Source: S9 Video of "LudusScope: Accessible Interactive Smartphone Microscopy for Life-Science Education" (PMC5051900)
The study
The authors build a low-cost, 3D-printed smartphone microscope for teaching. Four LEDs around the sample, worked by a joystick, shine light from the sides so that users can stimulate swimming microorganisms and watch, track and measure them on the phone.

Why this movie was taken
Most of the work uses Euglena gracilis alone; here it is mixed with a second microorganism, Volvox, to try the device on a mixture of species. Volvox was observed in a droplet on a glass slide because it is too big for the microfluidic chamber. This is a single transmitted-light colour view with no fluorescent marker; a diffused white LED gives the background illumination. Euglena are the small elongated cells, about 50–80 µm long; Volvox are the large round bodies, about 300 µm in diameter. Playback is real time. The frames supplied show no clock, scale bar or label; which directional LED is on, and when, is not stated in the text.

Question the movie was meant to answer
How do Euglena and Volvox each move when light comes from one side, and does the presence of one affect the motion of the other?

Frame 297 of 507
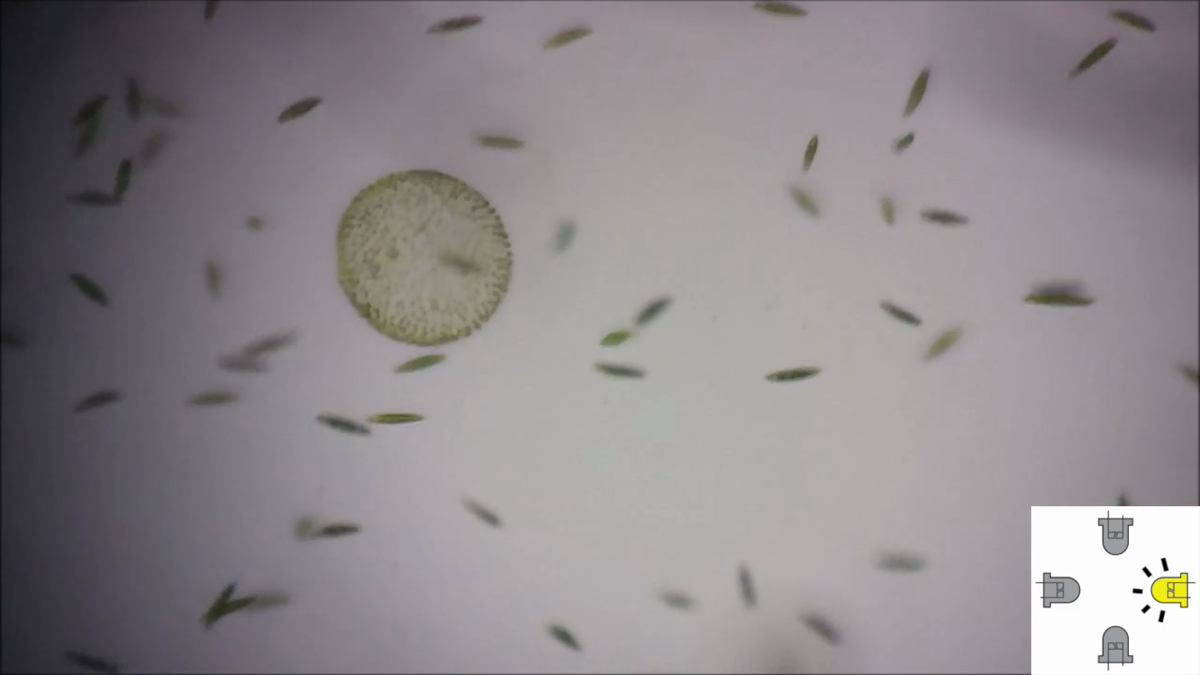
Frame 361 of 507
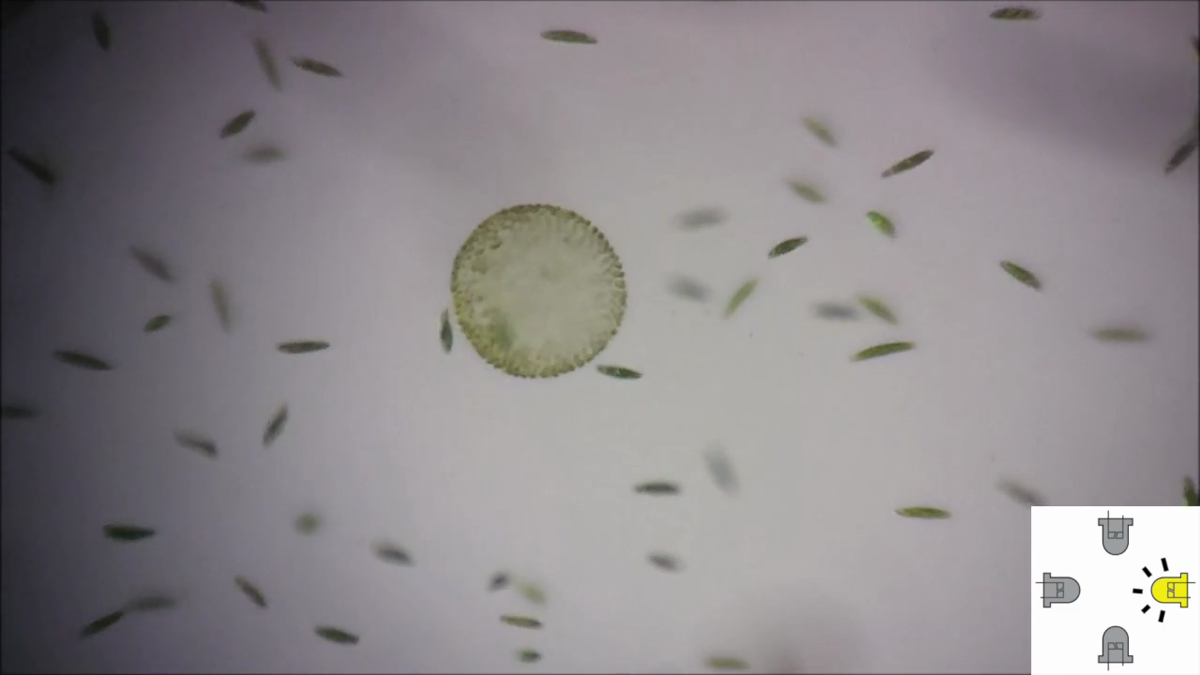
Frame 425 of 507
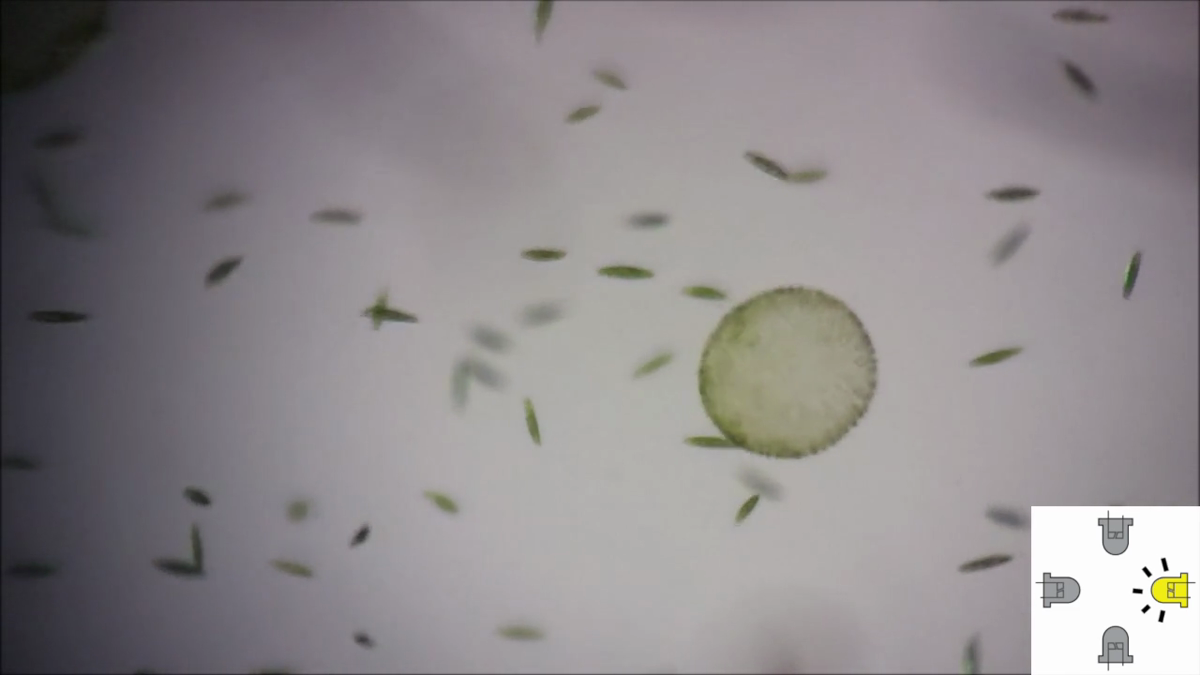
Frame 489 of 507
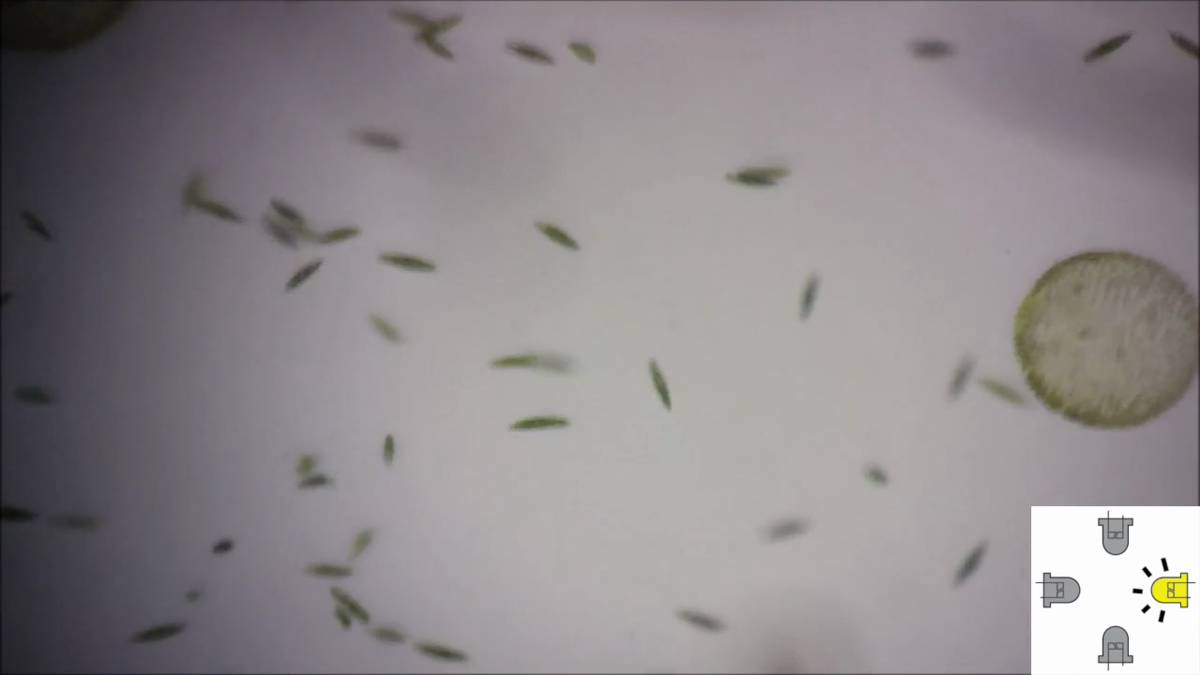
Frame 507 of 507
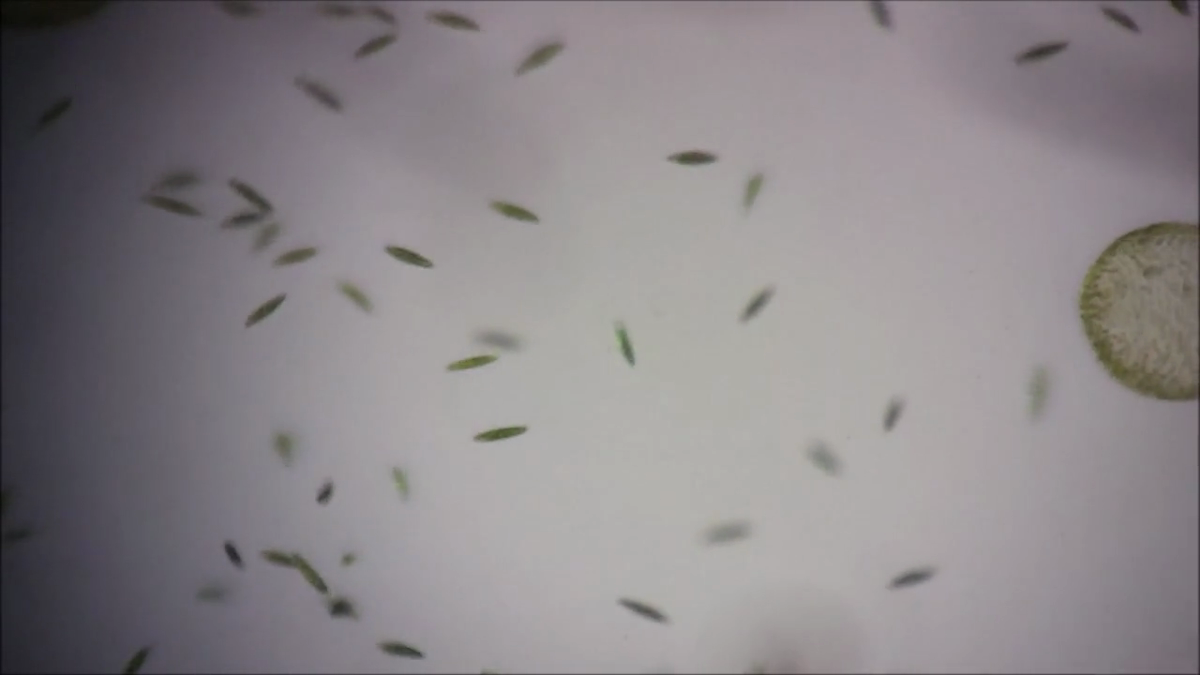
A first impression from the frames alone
Volvox goes from its slowest mid-field pace to a roughly threefold faster plateau under an apparently constant lamp. Seen: after its slowest stretch (about 297-361) the colony's pace climbs over roughly 40-50 frames, then stays nearly level from about 405, well above its earlier steady run. The notes report faster surface sliding late on. The lamp diagram does not change. A ramp then plateau suggests a change of swimming state rather than a steadily growing response along the light path. Inference: stronger flagellar drive, adaptation of the beating response, release from drag near glass, or a change in vertical tilt. Levelling out could explain part of the rise but not easily the excess over the earlier run, unless that run was tilted at unchanging focus-visible depth or slowed by a wall.

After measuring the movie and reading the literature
One Volvox triples its pace, spinning faster too
In the one Volvox colony that could be followed across a droplet toward a lamp, pace roughly tripled within about 50 frames and its rolling also sped up two- to threefold, which fits harder swimming better than mere levelling out, though the cause was not tested.

What could not be tested comes first. There is no side view, wall distance, flagellar imaging or lamp record, and only one colony (1 of 1) crosses the field. The speed change is seen; its cause is inferred.

A Volvox colony swims by beating thousands of surface flagella, which push it forward and roll it about its axis. If it only seems faster because it tips level with the picture, its roll rate need not change. If the flagella push harder, both should rise.

The observation holds. The colony ran at 2.6 px/frame, slowed to 1.6 by frames 345-356, then climbed over 357-410 to 5.3 ± 0.3 until about 475: 3.2 times the minimum, but only twice the early run. It dips near 445 and slows at the field edge. Repeated frames at 391-404 are compensated by larger steps. Euglena kept their usual speed and direction and brightness was flat, so playback and bulk flow do not explain it.

Surface rolling also rose. Kymographs steepen, and a rigid-sphere fit goes from 0.9 px/frame in the slow phase to 2.1-2.8 later. Over 283-441 speed and spin rise together (r = 0.94, overlapping windows), with a ratio near 2. The fit fails at 391-415, and the 415-439 values depend on reading a sign reversal as the opposite cap coming into focus.

Several measurements go against a simple story. Before frame 283 speed and spin were not proportional (r = -0.68). Spin at 150-210 was already 1.45. The fitted axis was strongly tilted at 181-211 without a matching focus change, and lay off the heading at 427-439. These could reflect contact with a surface.

Tilt alone is unlikely as the main cause: constant 3D speed needs three to four radii of depth travel, but focus moves through about one, and 35° of tilt accounts for a fifth. Wall release stays open (0.25): the colony changed height before the ramp, yet slowed during that change, and the speed-to-spin ratio did not rise.

Stronger flagellar drive in this colony is best supported (0.6). 'Constant lamp' is not shown: the inset is a drawing and the joystick is analogue.

The paper reports only attraction to light and, in Fig 4G, one untimed path. The nearest known result, PMC2920248, shows Volvox slowing to 35-45% at light onset and recovering in 3-4 s. What is left as new is spin followed with speed through one longer slow phase. A test: log lamp current and film many colonies from above and the side.

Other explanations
1. Levelling of a tilted swimmer at constant 3D speed. For: the focal section moves through the colony; fitted tilt 22-35° at 337-361, near level by 373. Against: 35° accounts for only about a fifth; the needed 3-4 radii of depth travel are not seen; spin magnitude itself rises 2.4-3.1-fold. Main cause 0.05; likely a partial contributor.
2. Release from drag near glass or droplet surface. For: the colony changed height by about a radius before the ramp; the early mismatch of speed and spin, and early tilt without focus change, would fit contact with a surface. Against: speed fell (2.6 to 1.9) during the height change and rose after it; release should help translation more than spin (inference), yet their ratio stayed near 2. Wall distance unmeasured. 0.25.
3. Playback, duplicate-frame or camera artefact. Against: Euglena speed steady, repeats compensated, brightness flat. 0.02.
4. Bulk flow. Against: Euglena drift unchanged. 0.03.
5. Load or contact from Euglena or another colony. Euglena overlap the colony in slow and fast phases; the neighbouring colony moved away from about 220-260, before the ramp. 0.05.
6. A change in lamp level by the analogue joystick: a possible trigger of the best explanation rather than a rival to it; untested.

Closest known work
Nearest: PMC2920248 (passages read; Volvox rousseletii). Light onset cuts speed to 35-45% within 1 s, recovery in 3-4 s, via transient reversal of anterior flagella; colonies then accelerate to the light. Same: slow phase then 2-3-fold acceleration toward a lamp. What is left as new: spin followed together with speed in one moving colony, a longer slow phase, and a plateau twice the earlier run, with the light step unknown.
PMC7616094 (passages read): adaptive drop-and-recover flagellar response in Volvox and relatives. Same: drive recovers under steady light. Differs: no single-colony speed-and-spin ramp in passages read.
PMC5070036 (passages read): swimming speed and angular velocity both arise from the same beating wave, compared across colony sizes. Differs: between colonies, not within one over time.
PMC7616084 (abstract opening only, not opened): Gonium phototaxis, background.

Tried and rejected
First Euglena tracking ran out of memory; repeated with less memory, then static false detections removed by a 0.4 px/frame cut. A combined lag-3 and lag-6 spin run returned no output and left only lag 3; lag consistency rests on central-window matches at lags 3, 5 and 8, which fail at 392-428. First focus reference was a wrong patch, corrected in a check, where passing Euglena contaminate several windows; the body drifts after 340 and leaves the patch by about 461, so constancy of focus is well checked only to 356. Polar rim rotation gives in-plane turning only. One brightness patch in a check was the white inset and was ignored. A spin-ramp fit (343 to 436) is loose; I do not claim which of speed and spin rises first. A constant speed/spin ratio over the whole track was tested and rejected (r = -0.68 before 283).

